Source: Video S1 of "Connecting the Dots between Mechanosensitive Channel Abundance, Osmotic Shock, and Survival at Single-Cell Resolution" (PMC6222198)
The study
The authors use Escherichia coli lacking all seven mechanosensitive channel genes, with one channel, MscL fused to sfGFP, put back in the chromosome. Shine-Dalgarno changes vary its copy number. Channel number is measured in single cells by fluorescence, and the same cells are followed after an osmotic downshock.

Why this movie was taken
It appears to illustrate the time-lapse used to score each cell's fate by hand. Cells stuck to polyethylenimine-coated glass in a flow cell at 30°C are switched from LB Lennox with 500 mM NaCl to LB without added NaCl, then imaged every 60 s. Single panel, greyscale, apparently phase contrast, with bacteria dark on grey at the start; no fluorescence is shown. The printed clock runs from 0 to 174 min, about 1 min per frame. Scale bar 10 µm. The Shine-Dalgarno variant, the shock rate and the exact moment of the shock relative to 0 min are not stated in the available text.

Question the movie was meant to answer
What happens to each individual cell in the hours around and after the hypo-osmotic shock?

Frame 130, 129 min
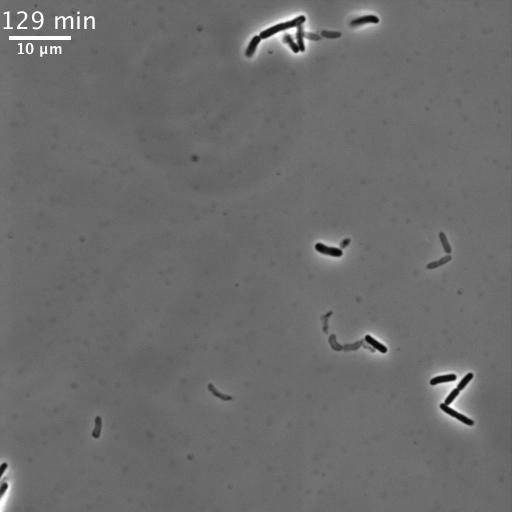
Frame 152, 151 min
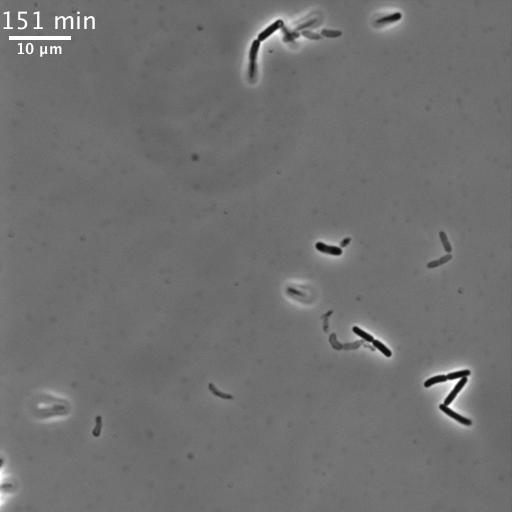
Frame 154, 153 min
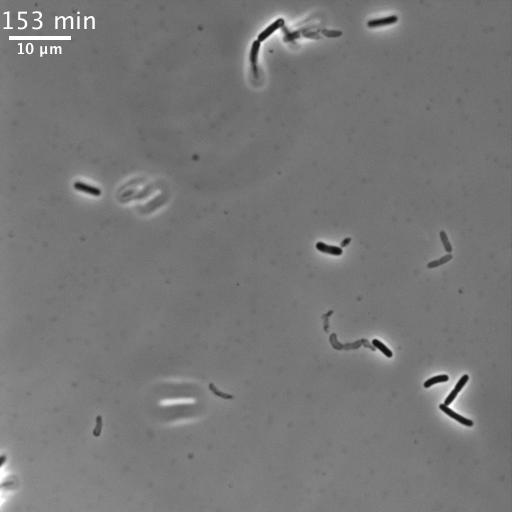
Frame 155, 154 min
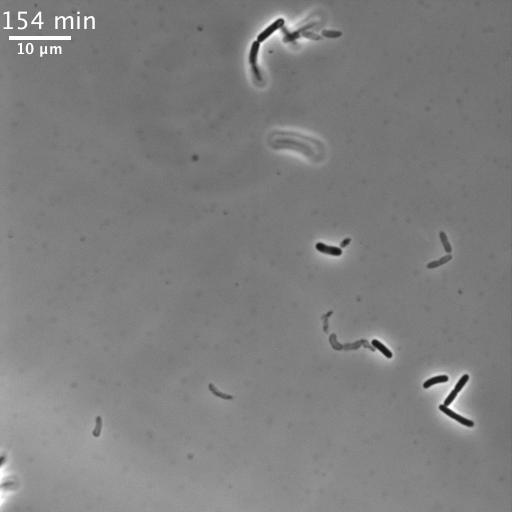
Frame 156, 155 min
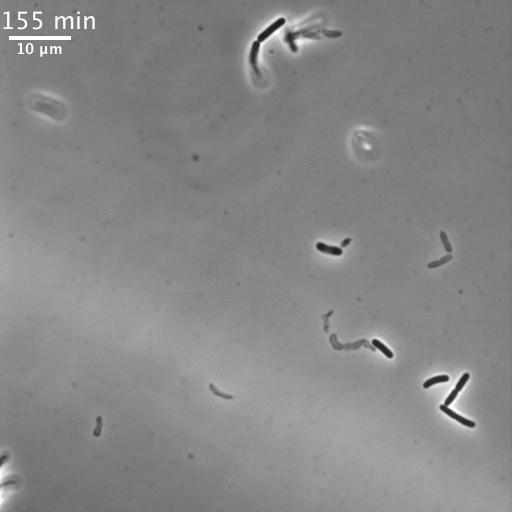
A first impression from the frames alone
The anchored end of this survivor switches: at 153 min the shed half appears to be the inner one beside the pale chain (corrects note 11). Between 129 and 151 min the cell lengthens mainly at its inner end, back past the pale neighbour, by roughly 2.5 µm against about 1 µm at the outer end (my estimate from the close-ups). At 153 min the cell left behind occupies the place of the outer half, while the ghost and pale chain have not moved. The inner half was therefore probably lost, contrary to note 11, which said the half joined to the pale chain stayed. At the previous loss, 127–128 min, the outer half went. Adhesion is thus not fixed to the founder's old pole. New wall can take over the anchor, as the curved lineage already hinted when it lost its older half at 99–100 min. This matters because any reading of old-pole or new-pole inheritance in this flow cell depends on which sister is retained. The alternative is that the outer half left and the inner half slid about 3 µm into its place.

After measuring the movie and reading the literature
A glued spot, not pole age, keeps cells
In this movie, whichever half of a dividing bacterium held its nearly motionless stuck spot stayed on the glass in 13 of 13 measured losses, so the half that stayed changed from one end to the other as a cell grew past its spot.

The cause of sticking cannot be tested here: the wall is unlabelled and the glass contact is not imaged. The stricter idea, that one inherited patch of wall does all the holding, failed in the curved lineage. What follows is about motion and which daughter stays.

The end cell of the middle chain shed its outer daughter at frames 73-74, 96-97 and 128-129, then its inner one at 153-154. The last loss is clear. The cell left behind matches the previous outer half within about 0.16 µm at both ends; the inner half would have had to slide 3.9 µm in a minute. The first reader's correction is right, and the older, chain-side pole left with the shed half.

Nothing needs to switch, however. One point in the cell hardly moves as it grows. Measured from the inner pole it lies at 0.06, 0.14, 0.30, 0.695 and 0.30 of cell length in successive cycles, yet on the glass it stays within about 0.6 µm from frame 48 to 175. The cell grows past a nearly fixed spot. By the cycle beginning at frame 129 the spot lay in the outer half, so the inner half was the free one.

The rule holds at every measured loss in three lineages: the half with the stationary point stayed in 13 of 13, whereas the half with the older pole stayed in 8 of 13. Mechanics makes the first number partly expected, and events in a lineage are not independent. One division, with the point near midcell, shed neither half.

Whether the spot is always the same wall is open. With non-growing poles the main lineage fits one patch, but the cap length was chosen afterwards. The upper curved lineage misses that prediction by 0.25-0.64 µm, and a lower cell became held beside its newly made pole. The reader's idea that newer wall can take over is thus unnecessary in the main lineage and possible in the curved ones.

The source paper scores fate and drops detached cells; its figures showing the time-lapses do not measure this. The nearest work, Duvernoy et al., measured asymmetric adhesion almost identically and found the old pole dominant; Hubert et al. agree under flow. Here the lean is to the older pole in only 8 of 16 cycles. What is left as new is modest: on polyethylenimine, in one movie, place of attachment rather than pole age told which daughter stayed. Pole inheritance should not be inferred from retention in this movie.

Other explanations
1. Outer half left, inner half slid into place. For: one-minute sampling cannot strictly exclude it. Against: a 3.9 µm slide in 60 s with a 0.16 µm match at both ends; the stationary point was already in the outer half. 0.02.
2. New wall took over the anchor (first reader). Main lineage: for, the point lies nearer the younger pole in frames 129-175; against, its position is explained by the spot present since frame 48, with no jump. 0.15. Curved lineages: for, the inheritance prediction fails, and after frame 110 a lower cell is held close to its newly made pole (0.14, then about 0); against, that pole may simply be held by its sister. 0.4 there.
3. Old-pole adhesion decides. For: 8 of 13 losses and 8 of 16 cycles agree. Against: the other half disagree. 0.05 as the controlling rule here.
4. The spot is contact with the dead neighbour, not glass. For: it lies roughly 1 µm from the neighbour's tip. Against: the curved lineages behave alike without one. 0.15 for the main lineage.
5. Drift or focus. Against: both registration references agree within 0.03 of cell length; fits in the added cycles agree on the side at every threshold that gave enough frames. 0.02.

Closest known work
Nearest, PMC5856753 (passages read), Duvernoy 2018: asymmetric adhesion of E. coli and P. aeruginosa measured from centre-of-mass shift against elongation, essentially the same quantity. Differs: they find stronger adhesion at the old pole even when it is renewed each generation; here, on polyethylenimine, the lean is to the older pole in only 8 of 16 cycles. Left as new: the reversal within lineages and the spot as predictor of the sister kept, in one movie.
PMC11263347 (passages read), Hubert 2024: under flow the old pole of dividing cells moves about half as much as the new. Differs: pooled pole motion; the passages read do not follow a spot through divisions.
PMC6923479 (passages read): growth on PEI and other coatings; passages read do not say which sister stays.
PMC4604555 (passages read): detachment from PET in bulk; no pole analysis in passages read.
PMC5491521 (abstract in search, a check, not opened): tethers detach and re-attach.

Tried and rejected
Against the reading: strict one-patch inheritance failed in the upper curved lineage; a second anchor arose near a new pole in the lower lineage; one division shed neither half; without inert caps the main-lineage predictions err by 0.04-0.12. Weak fits: upper cycle frames 101-117 had interval 0.03-0.61, but frames 112-121 refitted at lower thresholds gave 0.17-0.21, still left. Some threshold settings gave too few frames (Q1 at 0.35, Q2 at 0.2, U3 at 0.3). The lower-cell fits have residuals up to 0.65 px (0.86 px for one Q2 setting) because those cells swing.
Not measured: the upper loss at frames 51-52, the second sister of the main chain's end cell, and the top chain, which tilts out of focus.
A check failed and was redone as a check. The random-anchor probabilities of a check are not used: a fixed spot makes successive positions dependent and the cap length was chosen afterwards. Searches 17, 18, 27, 28, 30 and 31 found nothing closer.

